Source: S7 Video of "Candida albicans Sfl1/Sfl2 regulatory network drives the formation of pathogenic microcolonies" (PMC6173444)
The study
The authors grow the fungal pathogen Candida albicans in a chamber under continuous liquid flow, set to a shear force like that of saliva on teeth, and test which genes and transcriptional regulators affect how it grows on surfaces, using deletion mutants.

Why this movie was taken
It is one of a set of time-lapse movies, one per strain, comparing regulator mutants with wild type, which is filmed separately. This strain lacks the transcriptional regulator MCM1 (Δmcm1). Single panel, transmitted-light darkfield, no fluorescent marker: cells scatter light and look bright on a dark background. Cells are in YPD medium at 37°C on a coated plastic flow slide; flow is from right to left. For the first 2 h (attachment phase) the medium carries 1 × 10^6 cells/ml, with an image every 2 min; afterwards (growth phase) the incoming medium is cell-free, with an image every 15 min. The clock at upper left is in hours, from 0.10 to 14.25 h. Scale bar 100 µm.

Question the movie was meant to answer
How do cells without MCM1 attach to the surface and grow under flow, and what, if anything, do they build over time?

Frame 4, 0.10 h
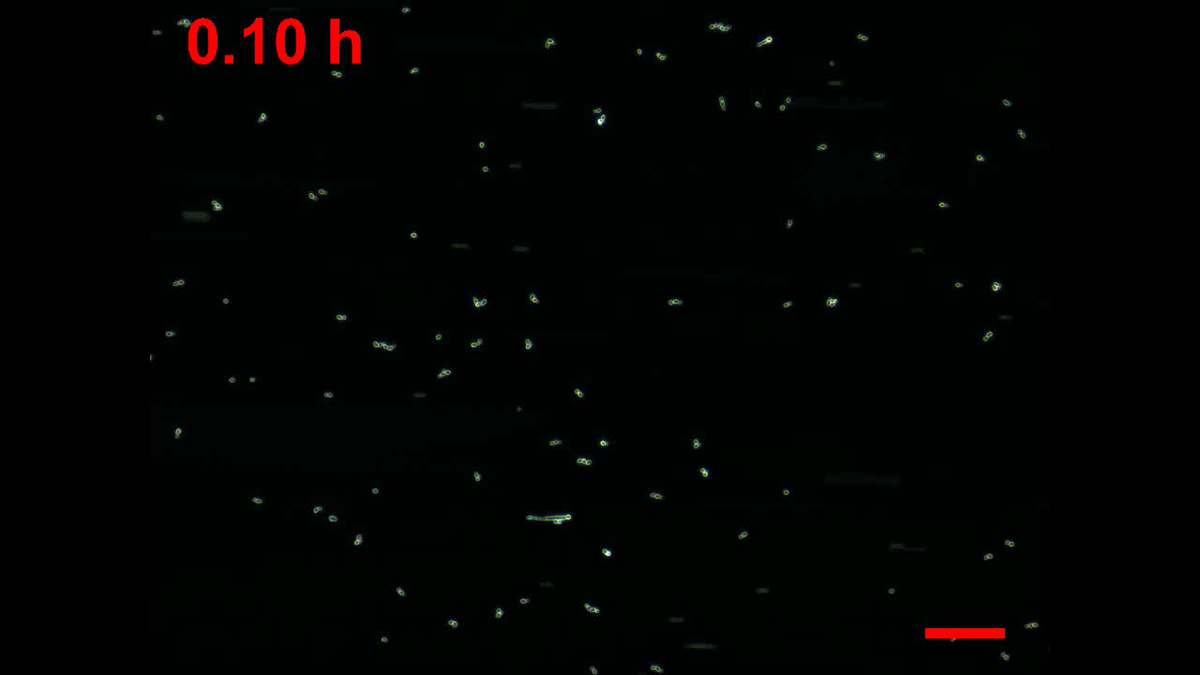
The system is a *Candida albicans* population settling from flowing medium onto plastic. Normally, wall adhesins such as the Als proteins and Eap1 let yeast cells hold on against shear. At 37°C in rich medium, many wild-type cells then switch to hyphae, whose own adhesins (Als3, Hwp1) bind cells to each other and the surface, helping to build a biofilm of yeast, filaments and secreted matrix. Mcm1 is a MADS-box transcription factor that works with partner proteins on cell-cycle and cell-surface genes. An earlier study named it an essential gene crucial for morphogenesis (cited in PMC2253631), so a viable deletion strain is notable; it may carry compensating changes, and loss of Mcm1 could alter adhesion, cell shape or both. The movie tests these separately: first capture from the stream, then growth by the captured cells alone.

At six minutes, the population is in early attachment. About 80 cells, doublets and small clumps scatter light as sharp points, so they were still or nearly still during the exposure, whereas fainter streaks along the flow axis are probably cells being carried past. Most settled cells are compact singles or doublets, probably mother and bud, with a few small clumps. One body about 50 µm long lies along the flow, perhaps a filament or chain that arrived preformed. The plastic is otherwise bare, and whether these cells will hold is still unknown.

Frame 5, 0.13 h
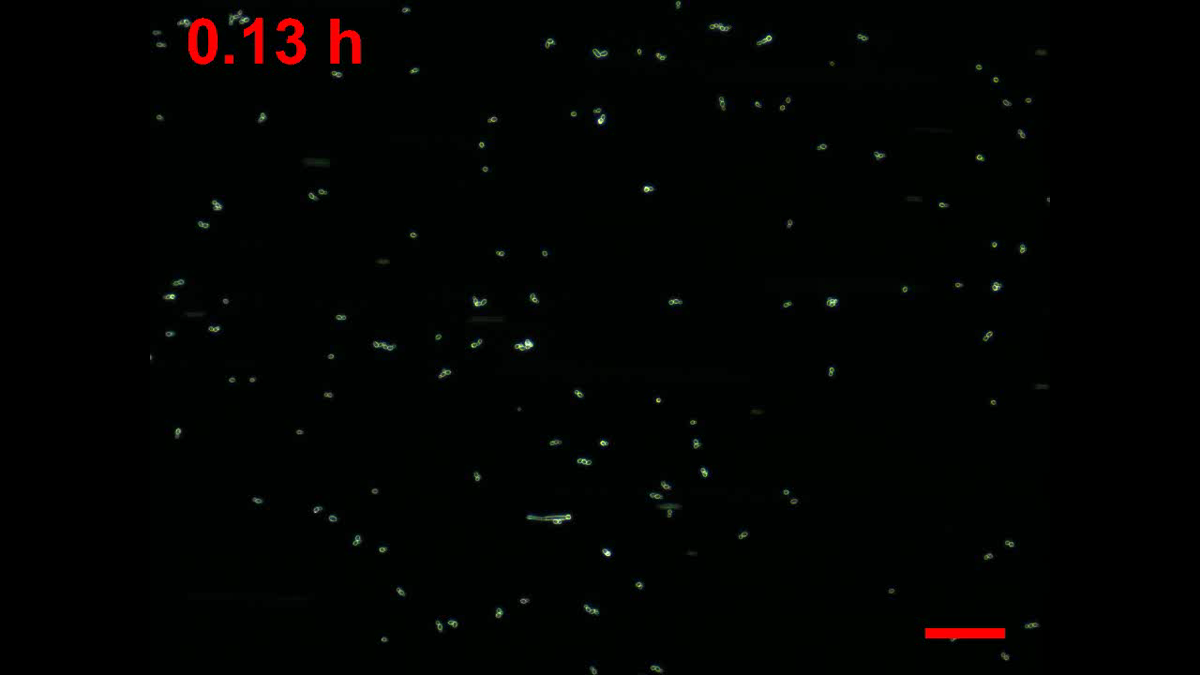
Mcm1-lacking cells are being captured from the stream, and those already captured are holding. Nearly every settled cell or doublet I can match from two minutes ago sits in the same place and orientation, with no clear rolling or sliding. That begins to answer the open question about holding: initial attachment to the coated plastic does not absolutely require Mcm1, probably because enough wall adhesin remains or nonspecific contacts suffice. Whether capture is slower than in wild type cannot be judged here.

New singles and budded-looking doublets occupy formerly bare plastic, raising the settled population by perhaps a third. Two minutes is far too short for division, so this gain is arrival. A few newcomers landed beside settled cells, and one small clump gained material on its downstream side. Cell-to-cell adhesion or slowed flow around the resident cells could favour this, but so could chance. The long body is still held and shows no clear elongation, and no new filaments are evident.

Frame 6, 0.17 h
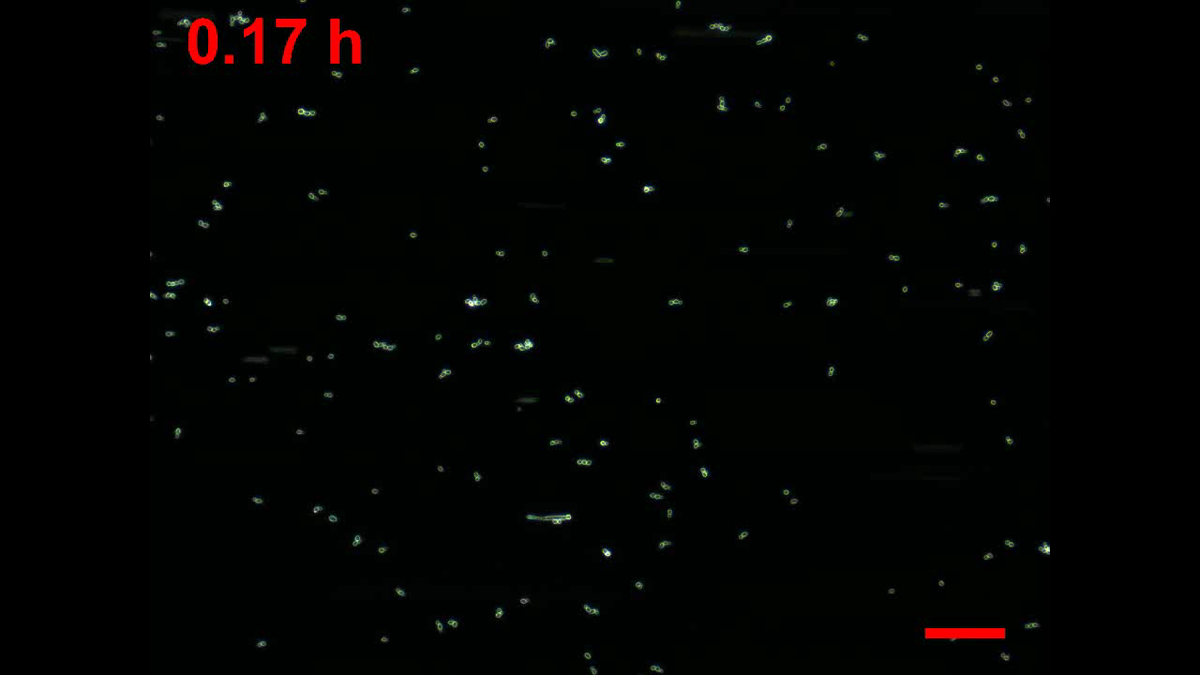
Attachment by arrival continues, and the *mcm1* mutant cells already on the plastic stay fixed. Essentially every settled cell I can match keeps its place and orientation, with no clear loss. That makes retention under this shear look reliable so far, although two more minutes say nothing about hours.

Newcomers are singles, doublets and a three-cell chain on bare plastic, plus a bright clump at the upstream edge of the field that probably came down as a preformed aggregate. The V-shaped clump gained cells on its downstream side, and a doublet landed just downstream of another. This is the second interval with such lee-side additions, which modestly strengthens the idea that resident cells slow passing ones or stick to them. However, a single cell also settled just upstream of a doublet, and most arrivals landed alone, so chance contact with the surface still accounts for most capture.

The long body remains about 50 µm, and the compact cells show no new germ tubes, so filamentation has not visibly begun.

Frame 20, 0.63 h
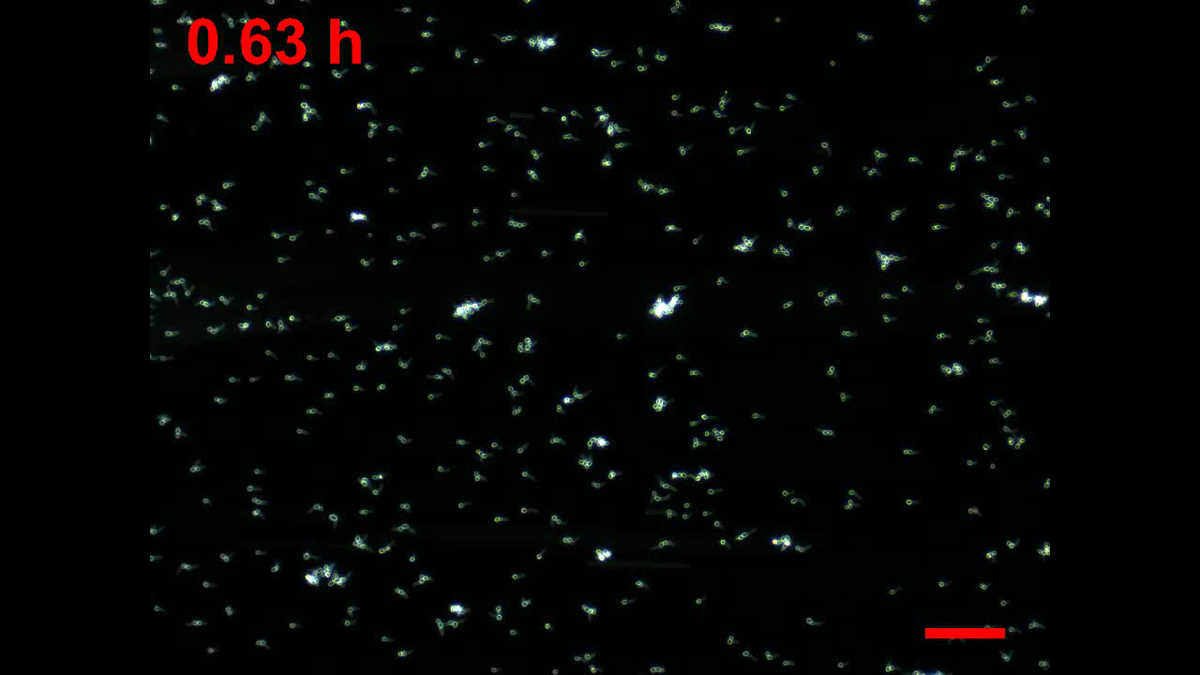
The *mcm1* mutant cells have begun to germinate while attachment continues. Cells that were smooth and round after landing now carry thin projections, about 10 µm long, which are probably germ tubes. They become widespread from about 0.5 h, as expected when 37°C and rich medium activate polarized growth, so Mcm1 does not seem to be required to start it. Roughly five in six point within 60° of upstream, against one in three expected by chance. Cells that landed compact by 0.30 h show the same bias while the mother stays within about 1 µm of its place, so dragging of the body behind a stuck tip does not explain it. Polarity may respond to flow or to the way each cell stuck, or the mother may pivot on the spot; these are guesses.

The settled population has grown about 2.6-fold, still mainly by arrival, since 28 minutes is too short for division to do this. Several residents have become bright multicellular clumps, and other aggregates landed in one step, so cell-to-cell adhesion also works in this strain. Such adhesion would strengthen as hyphal adhesins appear, but those are not visible here.

Retention is less complete than I suggested: the long body was gone by 0.23 h, while the doublet beside it stayed, and one clump later lost some cells. Most compact cells still hold.

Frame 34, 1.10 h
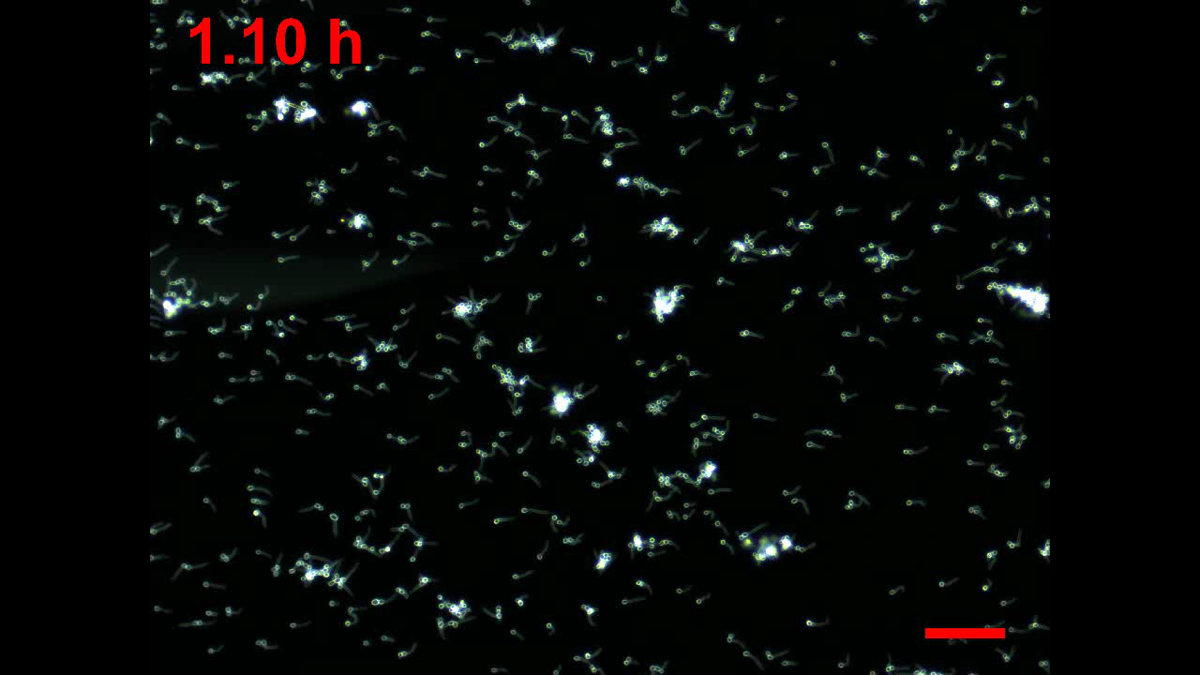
The captured *mcm1* mutant cells are now elongating as filaments, and incoming cells are adding mostly to clumps rather than to bare plastic. Many projections have about doubled to around 20 µm while the round mother cells stayed in place, which supports the germ-tube reading. Cell by cell the tubes gain about 20 µm/h, with a wide spread, probably driven by secretory vesicles delivering membrane and wall material to the tip, so this early growth continues in a strain without Mcm1. The tubes look narrow and smooth-sided, but septa are not resolved, so true hyphae cannot be confirmed. About four in five still point upstream.

Several clumps formed in jumps, one around a resident pair by 0.80 h and another on a chain near 1.03 h, so cells are probably arriving as aggregates and sticking to residents. The count of separate settled objects rises by only about 40, against more than 200 in the previous interval. Hyphal adhesins on the new tubes could favour capture by residents. Additions on upstream as well as downstream sides weaken my lee-side idea. Some older clumps loosened or lost cells, so cohesion is incomplete.

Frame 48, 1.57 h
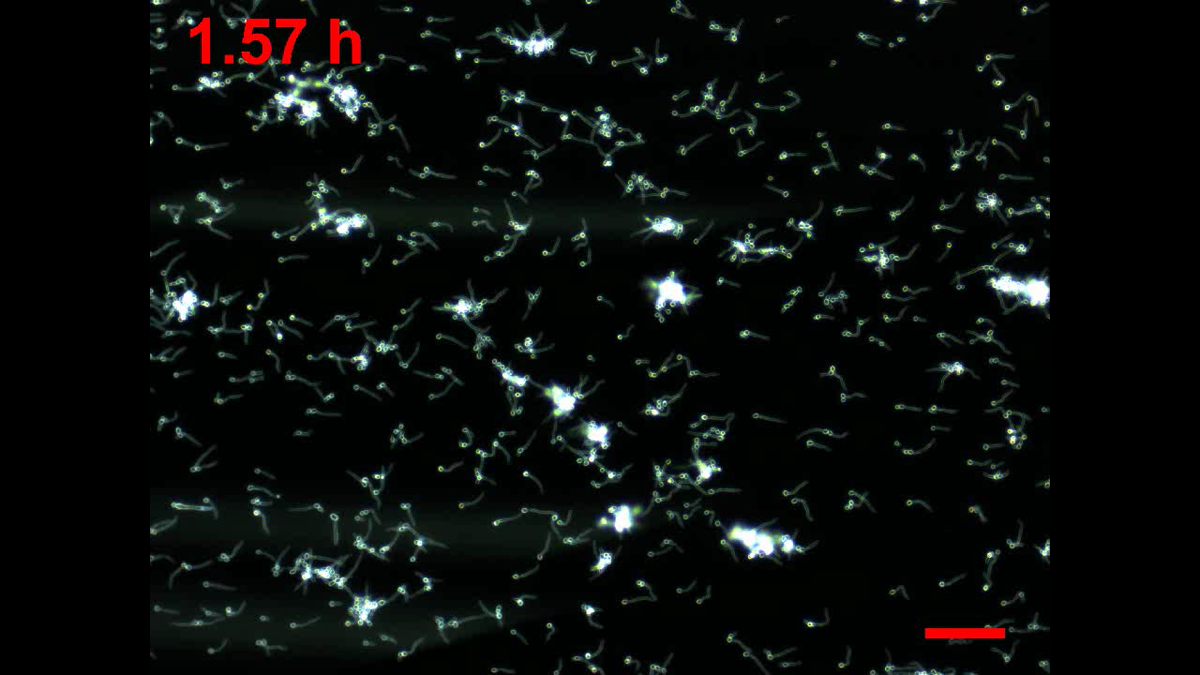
The *mcm1* mutant cells are still extending filaments steadily, and their aggregates are now growing, shifting and in places coming loose. Tubes that were around 20 µm now typically measure about 30 µm, the longest near 40 µm, while their mother cells stay put, giving the same rate of about 20 µm/h. Tip growth is thus sustained in this strain. Most filaments look unbranched, as expected so early.

Bare plastic gains few singles. Instead, a large aggregate landed by 1.27 h beside a small resident clump, and other clumps thickened, including one that extended downstream by 1.50 h. Radiating tubes now bristle from several clumps; they probably offer passing cells more adhesive surface, though the adhesins themselves are unseen.

Within two minutes, between 1.47 and 1.50 h, one clump vanished, leaving a few of its surface-bound cells behind, and a similar one appeared about 115 µm directly downstream, so it probably tore free and restuck. Larger clumps catch more drag per surface contact, which could explain why individual cells hold better.

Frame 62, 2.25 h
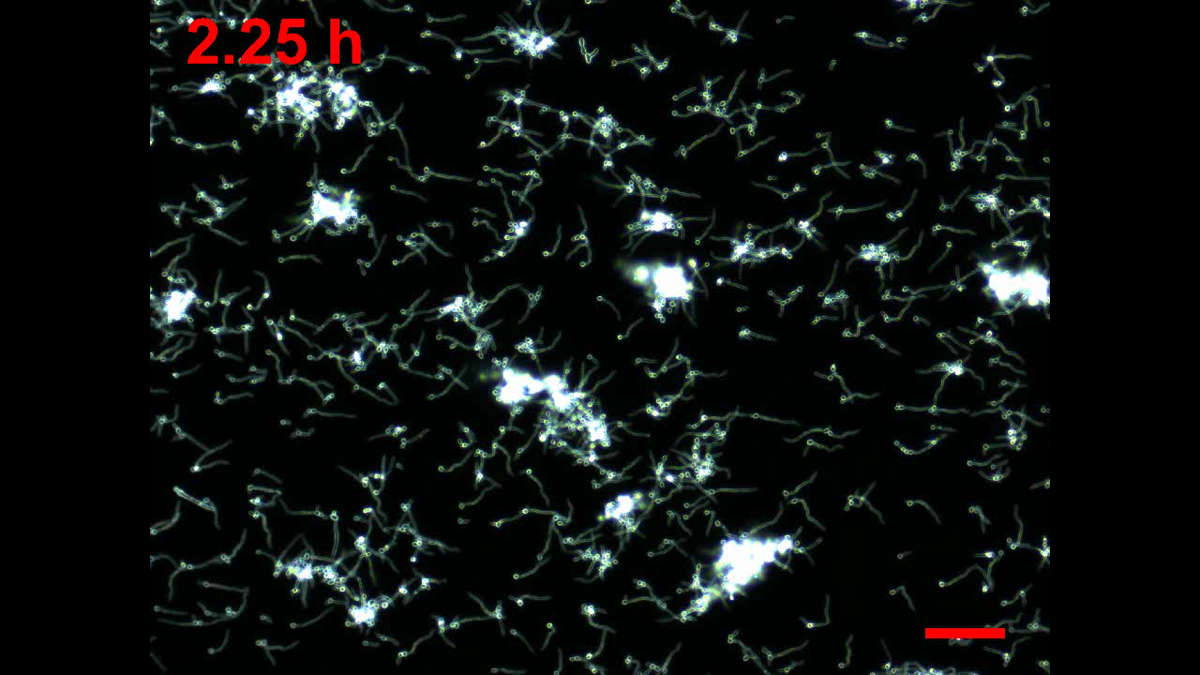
The *mcm1* mutant cells keep extending their filaments, and their clumps merge and remodel as attachment gives way to growth. Filaments that can still be traced alone typically reach 35–45 µm from fixed mother cells, and the longest about 50 µm, so tip growth continues near its earlier rate. Neighbouring filaments increasingly cross, an early step toward a mesh.

Before 2 h, the clumps grew mainly in steps. The large clump nearest the lower edge gained a downstream tail between 1.63 and 1.97 h, another gained one by 1.63 h, and new material bridged two neighbouring clumps by 1.87 h. Such jumps mean aggregate capture, not division, and these downstream tails partly revive the lee-side idea. The blurred tails probably rise off the plastic.

Cohesion remains uneven: one small clump opened into separate filamentous cells by 1.87 h, and a larger one did so by 2.25 h, either by shedding upper cells or by settling flat. The incoming medium is now cell-free, so further expansion must come mostly from residents, apart from cells shed upstream.

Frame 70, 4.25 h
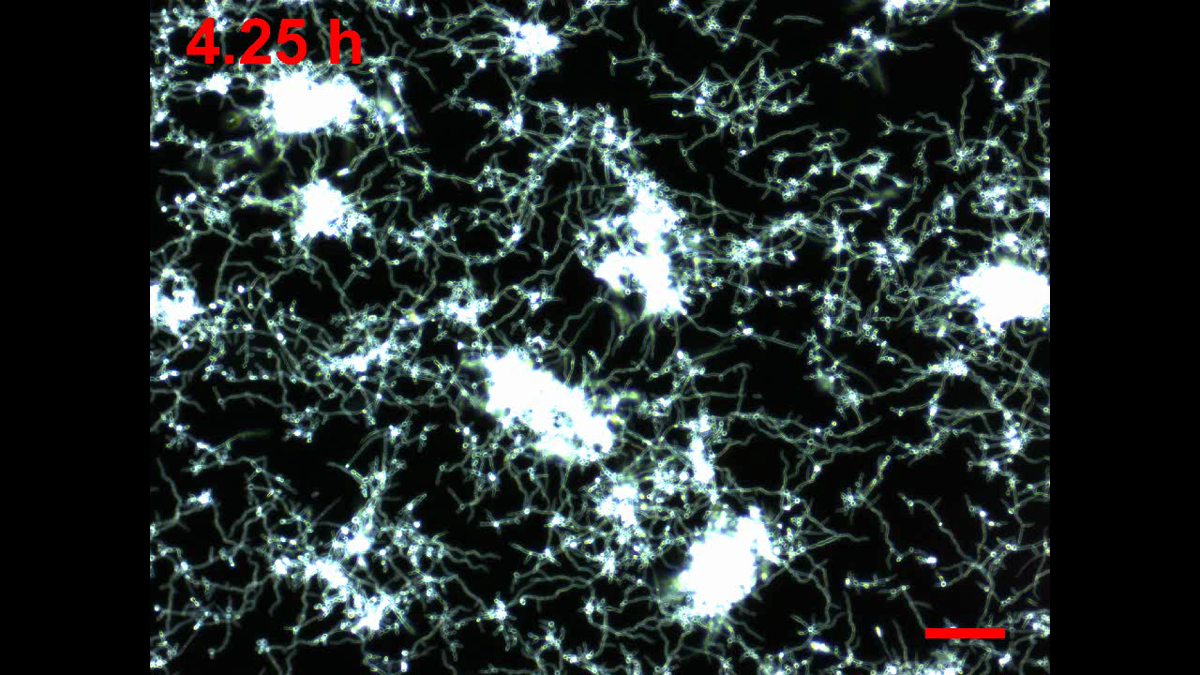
The *mcm1* mutant cells are now building a biofilm from the cells already captured, as filaments knit into a mesh and clumps fill in from within. Cover rises from roughly a sixth of the plastic at 2 h to about half, and most of the expansion is gradual, as expected with cell-free medium. The elongated central clump closes its internal gaps, its fringe lengthens, and the two upper-central clumps join by about 4.0 h. Many filaments now cross or run beyond the spacing between neighbours, so individual lengths are hard to trace, but tip growth clearly continues.

One burst of rearrangement interrupts this. A large aggregate sits on a downstream clump at 2.75 h and is mostly gone by 3.00 h, leaving a thin tail trailing downstream, while the lowest large clump loses or folds its tail and loose cells and short filaments newly rest on bare plastic. Shed material is therefore still being caught, torn off and restuck although the inflow carries no cells.

Bright compact bodies now dot many filaments and gather at junctions, sparse at 3.0 h and common by 4.25 h. They are probably lateral buds or young branches emerging near septa, plus some restuck cells. Wild-type hyphae in a similar flow chamber at 37°C were also profusely budded (PMC5715965). Bare plastic persists between strands.

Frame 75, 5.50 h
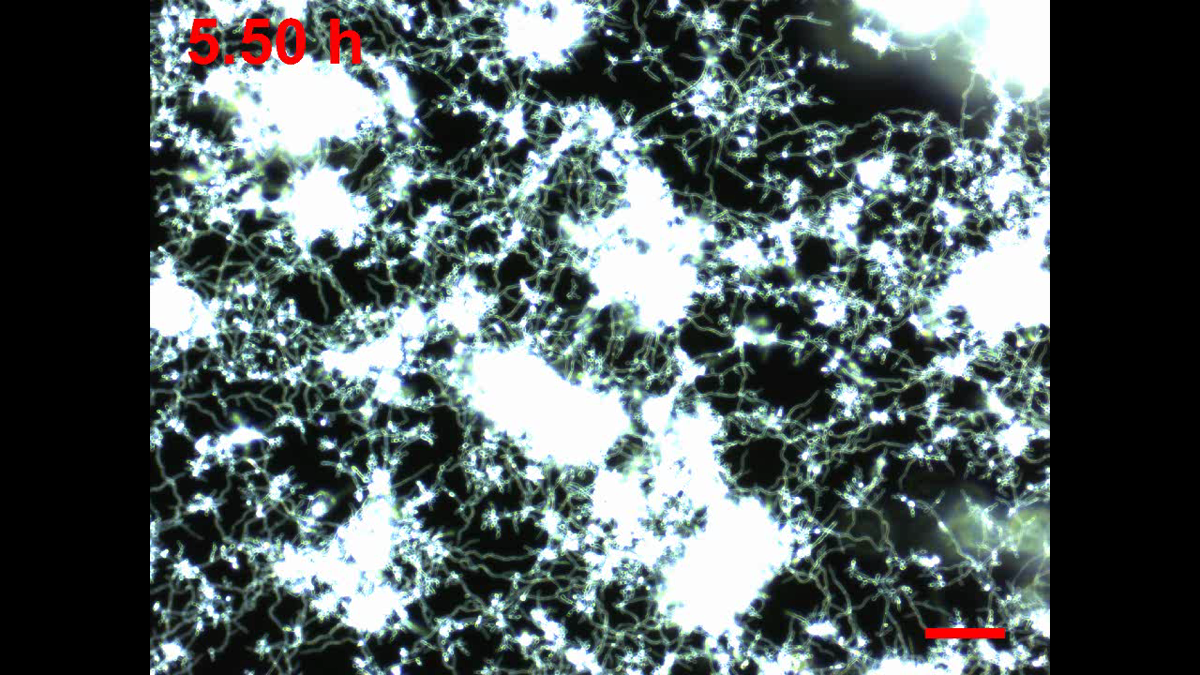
The *mcm1* mutant cells are thickening their mesh mainly through compact cells multiplying along filaments that are already in place, raising cover from about half to three quarters. Many traceable filaments keep their course, with some new branches bridging gaps, while the bright bodies on them multiply into clusters at the same sites. This steady, local gain favours lateral budding over shed cells restuck, so these filaments probably produce yeast-form cells without Mcm1. Short branches contribute too, and some recapture remains possible.

Resident clumps also expand gradually. The upper-central one fills its gaps, and the loose cluster above the lowest large clump merges with it by 5.50 h. Division and compaction probably both contribute, although saturated scattering exaggerates their area.

Raised biofilm is also entering the view. A glow at the upper upstream corner by 4.75 h is followed by a large blurred mass over the upper edge at 5.00 h, which lies farther upstream by 5.25 and 5.50 h. Free drift would carry it downstream, so it is probably an attached flap swinging above the plastic, though successive aggregates could mimic this. A second blurred patch near the lower upstream side stays in place from 5.00 to 5.50 h with sharp filaments beneath it, as an attached, lifted layer would. Windows of bare plastic persist beneath the mesh.

